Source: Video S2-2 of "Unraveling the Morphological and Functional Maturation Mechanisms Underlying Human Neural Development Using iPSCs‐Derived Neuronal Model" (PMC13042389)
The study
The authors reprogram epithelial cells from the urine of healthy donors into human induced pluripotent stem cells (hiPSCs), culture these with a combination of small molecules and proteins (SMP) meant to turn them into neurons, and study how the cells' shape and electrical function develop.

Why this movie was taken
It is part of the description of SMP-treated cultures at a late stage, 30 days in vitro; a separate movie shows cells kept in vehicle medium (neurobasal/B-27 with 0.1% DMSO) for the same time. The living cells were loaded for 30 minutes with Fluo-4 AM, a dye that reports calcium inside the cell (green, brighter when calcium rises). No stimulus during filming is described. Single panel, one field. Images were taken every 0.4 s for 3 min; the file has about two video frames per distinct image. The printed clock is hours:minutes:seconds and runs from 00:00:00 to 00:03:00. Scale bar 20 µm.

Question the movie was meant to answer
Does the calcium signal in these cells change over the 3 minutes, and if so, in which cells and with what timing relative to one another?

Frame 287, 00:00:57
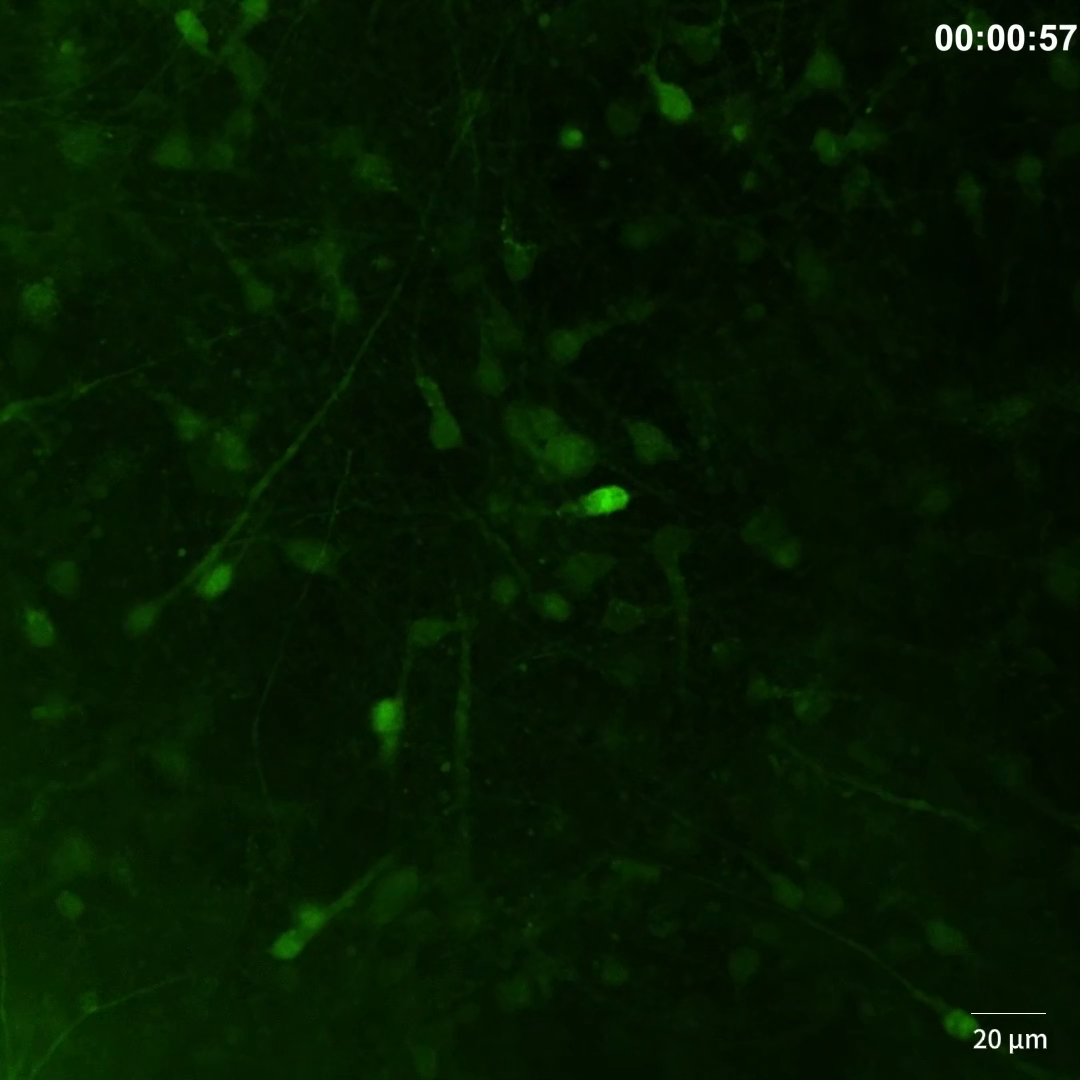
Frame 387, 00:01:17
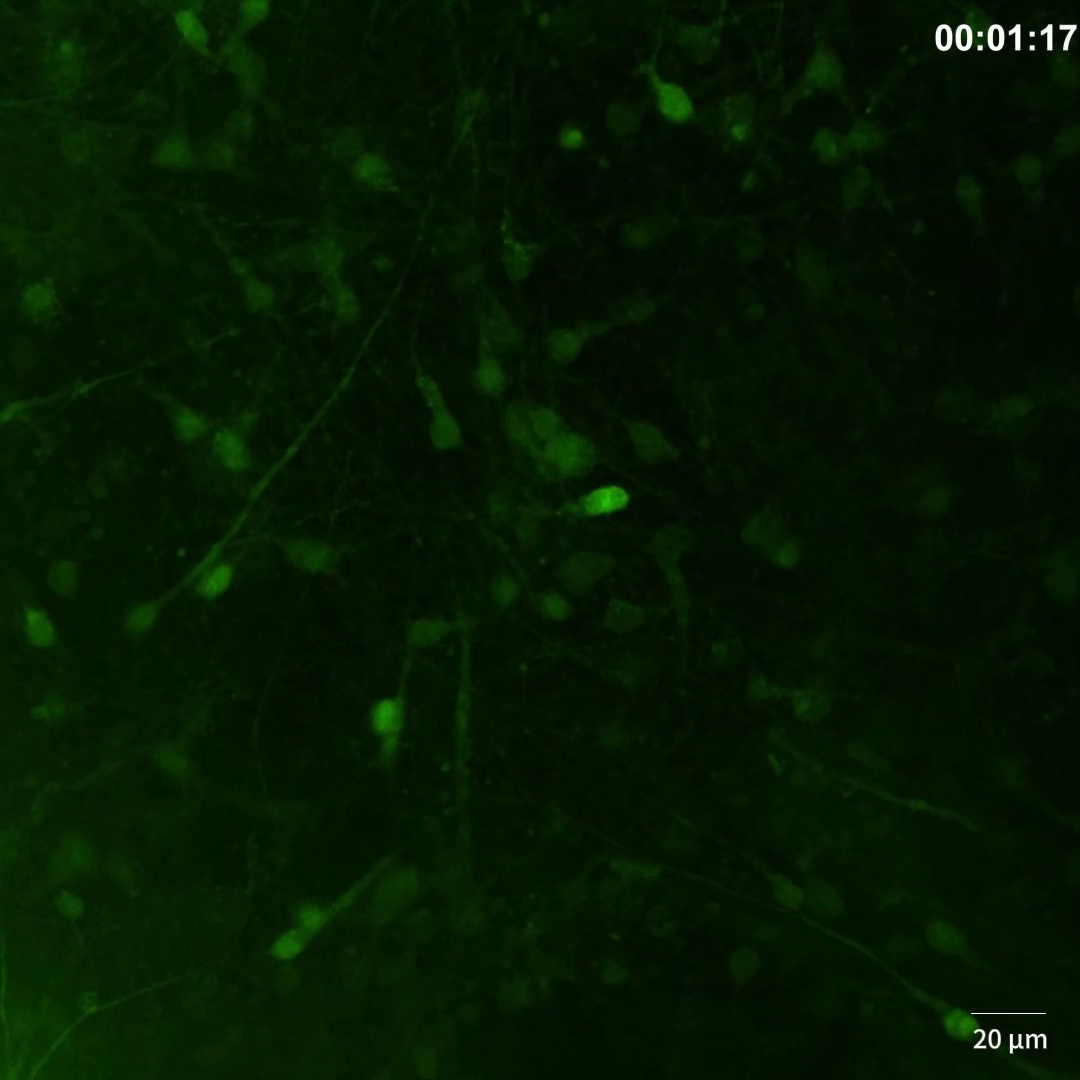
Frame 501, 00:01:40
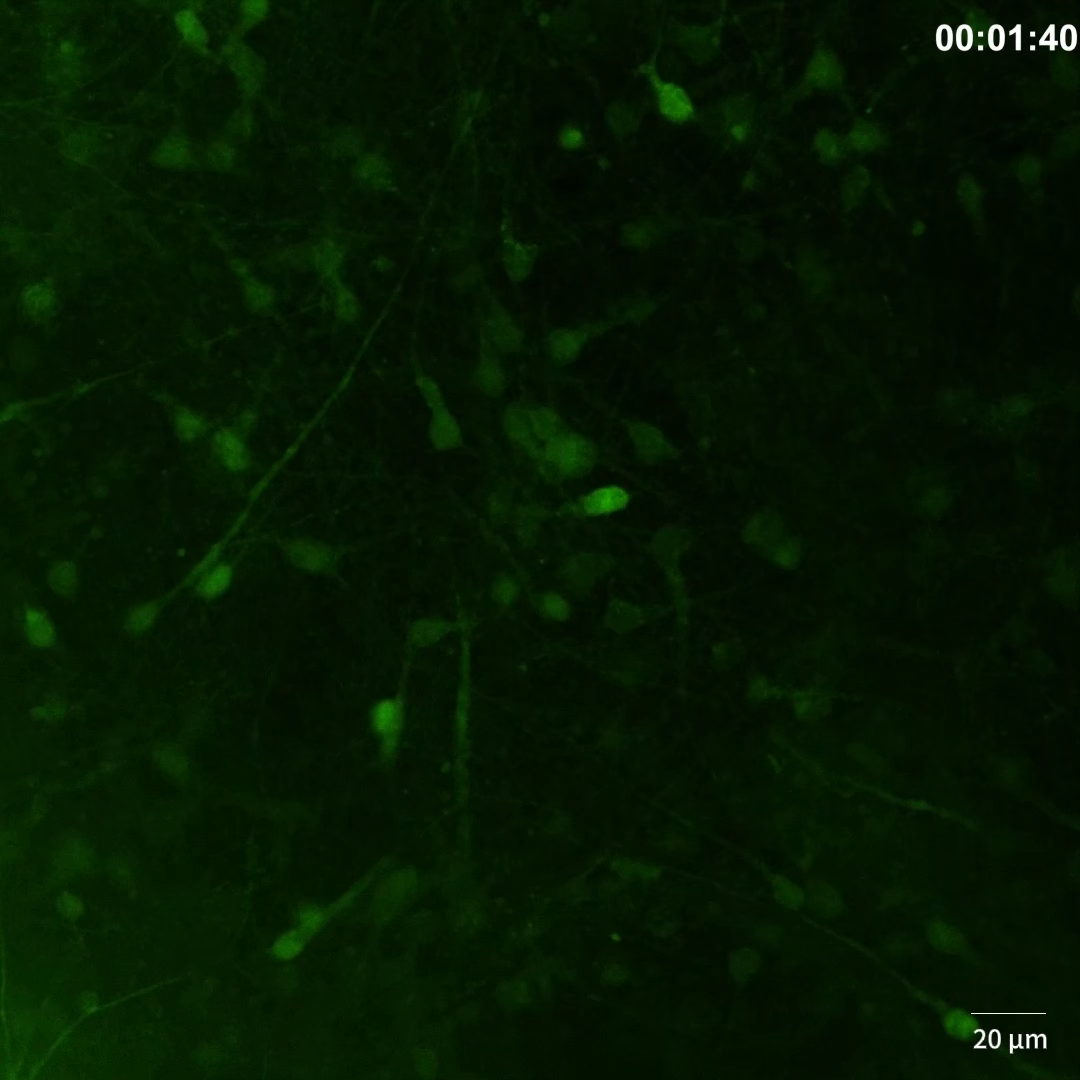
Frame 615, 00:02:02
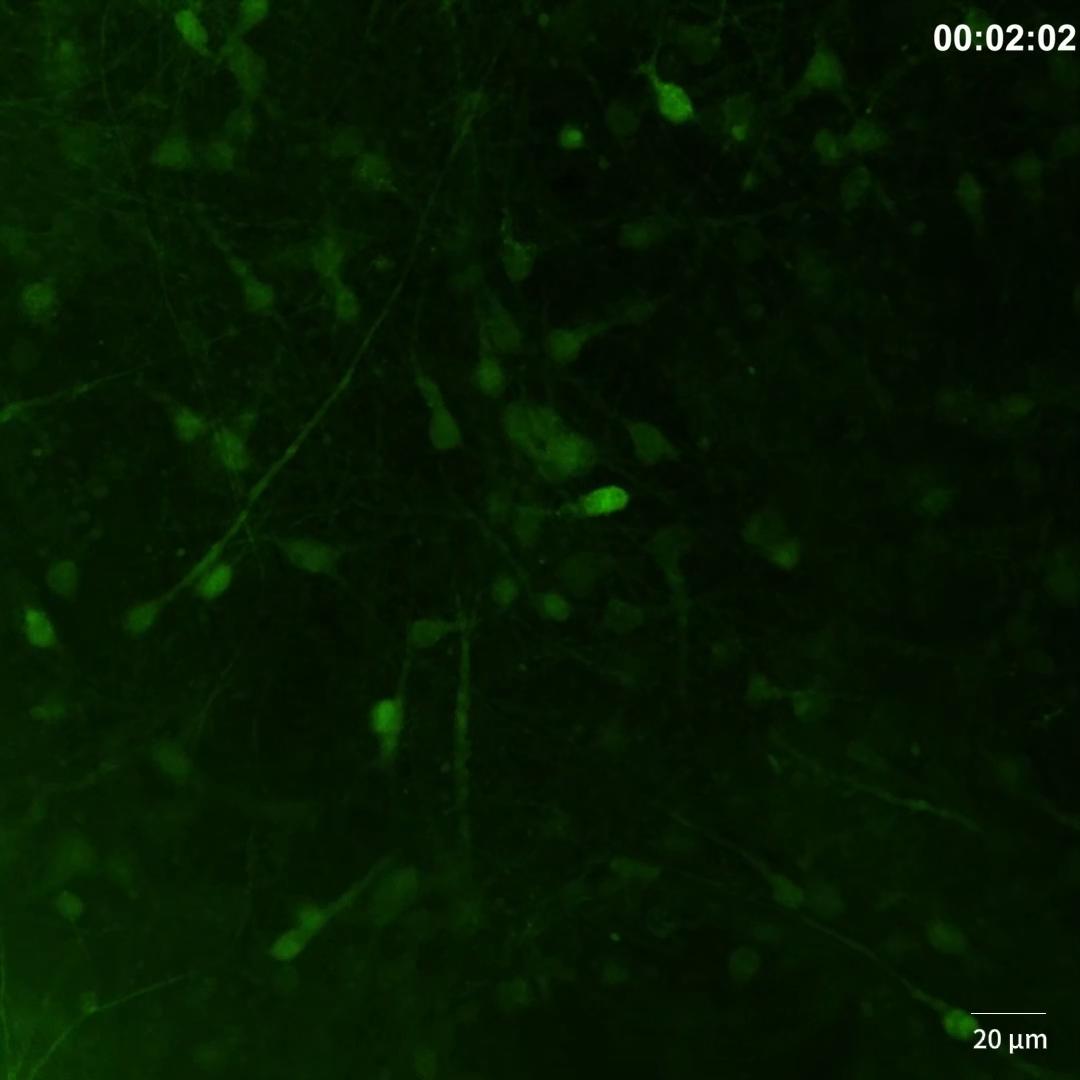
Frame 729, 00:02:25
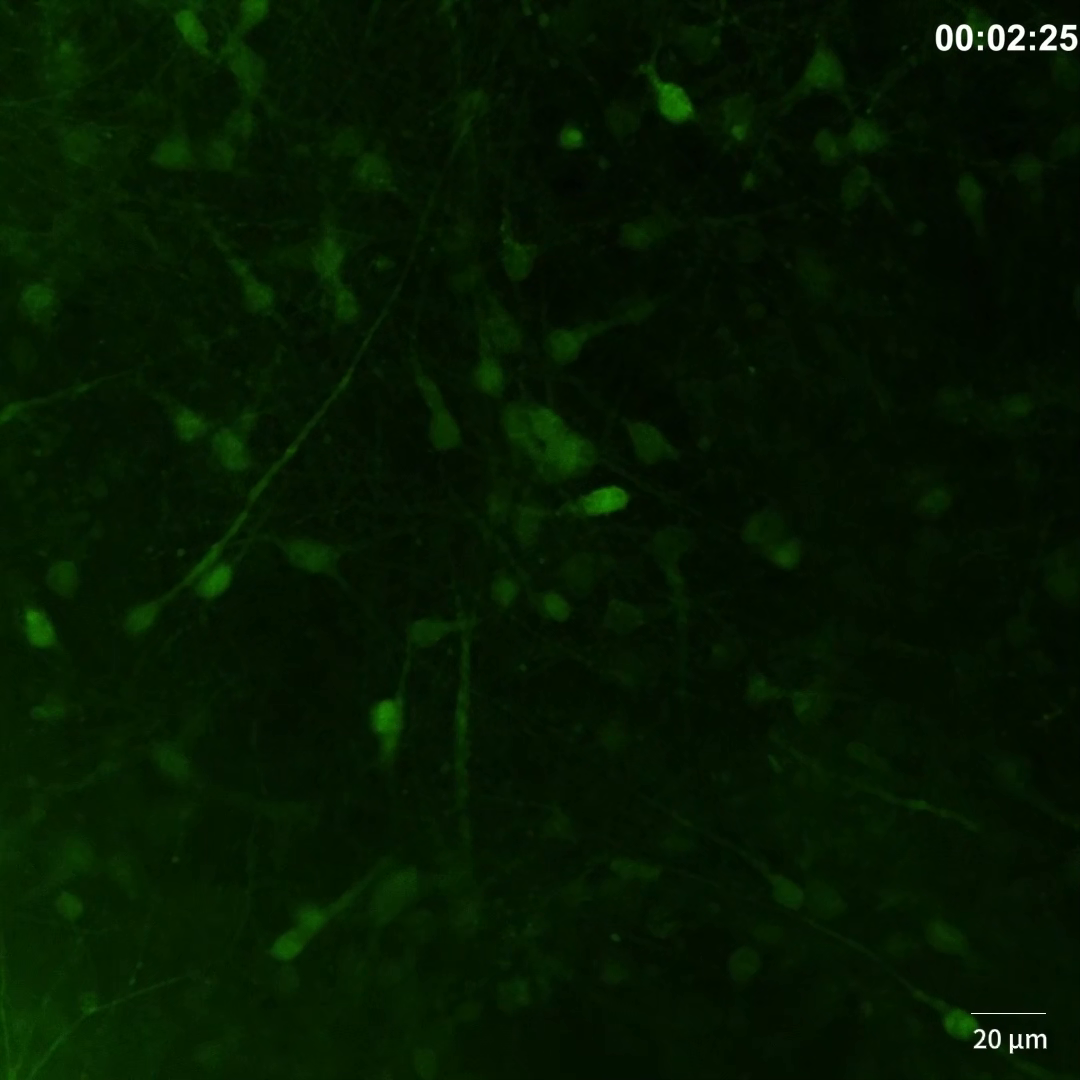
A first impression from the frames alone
Different neurons convert, one by one, from separate calcium transients to a lasting high-calcium state. Seen and noted: several cells first fire brief transients, then return less and less to baseline, and finally hold a raised level for tens of seconds to minutes. Conversion times differ between cells, so no single event set them off. Inference: repeated entry outpaces pumping, giving a persistent 'up' state (plateau potential, depolarisation block with standing calcium current, or store-operated entry). Cumulative phototoxicity or dye stress is the main rival, because the number of converted cells grows with exposure. The background predicts changing calcium but not this one-way conversion.

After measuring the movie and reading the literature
Eight neurons' calcium pulses give way to plateaus
In one three-minute film, 8 of 54 pulsing spots measured in a human stem-cell-derived nerve culture went from separate calcium pulses to a raised level that was still present when filming stopped; the cause, which could be the imaging light, was not tested.

Untested first: nothing here varies light, dye, drugs or voltage, and no second treated calcium movie exists. The cause and its repeatability are unknown, and the paper's own figure of this experiment, S4, could not be opened.

What is seen: 8 of 54 active spots, among 159 measured in one field, give separate calcium pulses and then a raised level until filming stops. The last returns to baseline fall at about 27, 108, 112, 131, 136, 144, 145 and 151 s, leaving plateaus watched for 29 to 152 s. The eight were chosen by eye; a strict detector also finds all eight. The field does not drift and no chosen cell saturates the display.

The direction in time is less secure than it looks. The detector finds 14 forward cases and 5 in the reversed film (p=0.064). With trends removed it finds 7 against 0 (p=0.016), but only four of the eight are among those seven. One cell sinks to half height by the end. Others outside the eight plateau and return to rest, fade while merging, or pulse on unchanged.

Do pulses quicken first? Only pooled over seven testable cells (p=0.039); no single cell is significant, and one trends the other way before jumping to its plateau in one step. Resting level rises clearly beforehand in three of eight. Decay lengthens in five of seven and shortens in two, not significant pooled (p=0.26), so the reader's idea of entry outpacing clearance is neither shown nor excluded. Plateau height lies between 0.75 and 1.06 of earlier peaks in six of seven measurable cells.

Growing depolarisation ending in tonic bursting or block is my best inference, about even odds. Light or dye stress may lie behind it, also about even: conversions come late (p=0.013), five of eight between 126 and 152 s, and 35 of 50 vehicle spots brighten, though that film contains a recording jump at 122 s and different cells. The detector finds 0 of 50 plateaus there, a weak control because those cells hardly pulse. The late cluster also leaves room for a shared event, although pairwise timing is no better than chance. 'No single event' is therefore not established.

The source text reports synchronized spikes, with peaks and frequency from five cells per group, and no plateau in the passages found. The nearest paper opened, PMC8167095, shows sustained single-cell plateaus after magnesium removal, with oscillations following. What remains new is the unstimulated order, pulses then plateau, in eight spots of one field: a new case of a known kind.

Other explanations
1) Light or dye stress upstream: about 50%, compatible with the proximate reading; untested. 2) Repeated entry outpacing clearance (the reader's mechanism): about 20%, NOT excluded. Half-decay trend is positive in 5 of 7 cells, negative in 2 (ROI 7 significantly, p=0.01); mean rho +0.16, p=0.26. Prior pulse counts range from 1 to 14, against a fixed count; the positive rank correlation of count with time (rho 0.70, n=9) is expected because later cells had longer to pulse. 3) Shared network or epileptiform event: about 20%. For: 5 of 8 convert within 126-152 s; conversions are not uniform in time; ROIs 30 and 22 share 4 onsets (0.6 expected); whole-field coactivity slightly above shuffled (16 v 12, and 10 v 9). Against: one pair at p<0.02 is no more than chance for so many pairs. So the reader's 'no single event' is not established. 4) Dye (not display) saturation capping the plateau: about 20% contribution; untested. 5) Focus, haze or bleaching: about 3% for the eight, likely for slow monotonic trends elsewhere. 6) Store-operated entry: cannot tell, about 5%.

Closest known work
NEAREST OPENED: PMC8167095 (passages): cultured hippocampal neurons, Fluo-4, zero Mg; sustained single-cell calcium plateaus with cell-to-cell differences in recovery. Differs: triggered by zero Mg, and oscillations follow the plateau rather than precede it. LEFT AS NEW: only the unstimulated order, pulses then plateau at different times in 8 of 54 ROIs of one human iPSC culture.
Others opened (passages): PMC11452489, calcium transients in cultured neurons reflect action-potential plateaus lasting about seconds, no conversion; PMC2835761, fluo-4-induced spikes in SCN; PMC13099384, human iPSC neurons with CACNA1D L271H enter depolarisation block earlier on current injection; PMC7642238, media phototoxicity and Fluo-4 in human neurons; PMC3904216, light-driven depolarisation block with ChR2; PMC11567556, imaging phototoxicity in organoids, its reference list includes confocal imaging inducing calcium transients; PMC4877528, no match for plateau or sustained.
Abstract only: PMC9313431, PMC6769071, delayed calcium deregulation under added glutamate; closest in kind for single-cell switching to sustained calcium, not opened.

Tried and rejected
Frame duplication, xy drift, display saturation: not the cause. Loose detector (20 v 9): contaminated by slow ramps. My earlier claim that decay does not slow: withdrawn, 5 of 7 cells trend slower, not significant pooled. My earlier claim of quickening in single cells: withdrawn; only the pooled trend before conversion holds (p=0.039). Conversion time against position: none in 9 detector-selected cells, which include doubtful ones. The rise from 0.07 to 0.88 in cells above half-maximum is largely built in by choosing the eight. Pairwise synchrony: no more than chance.

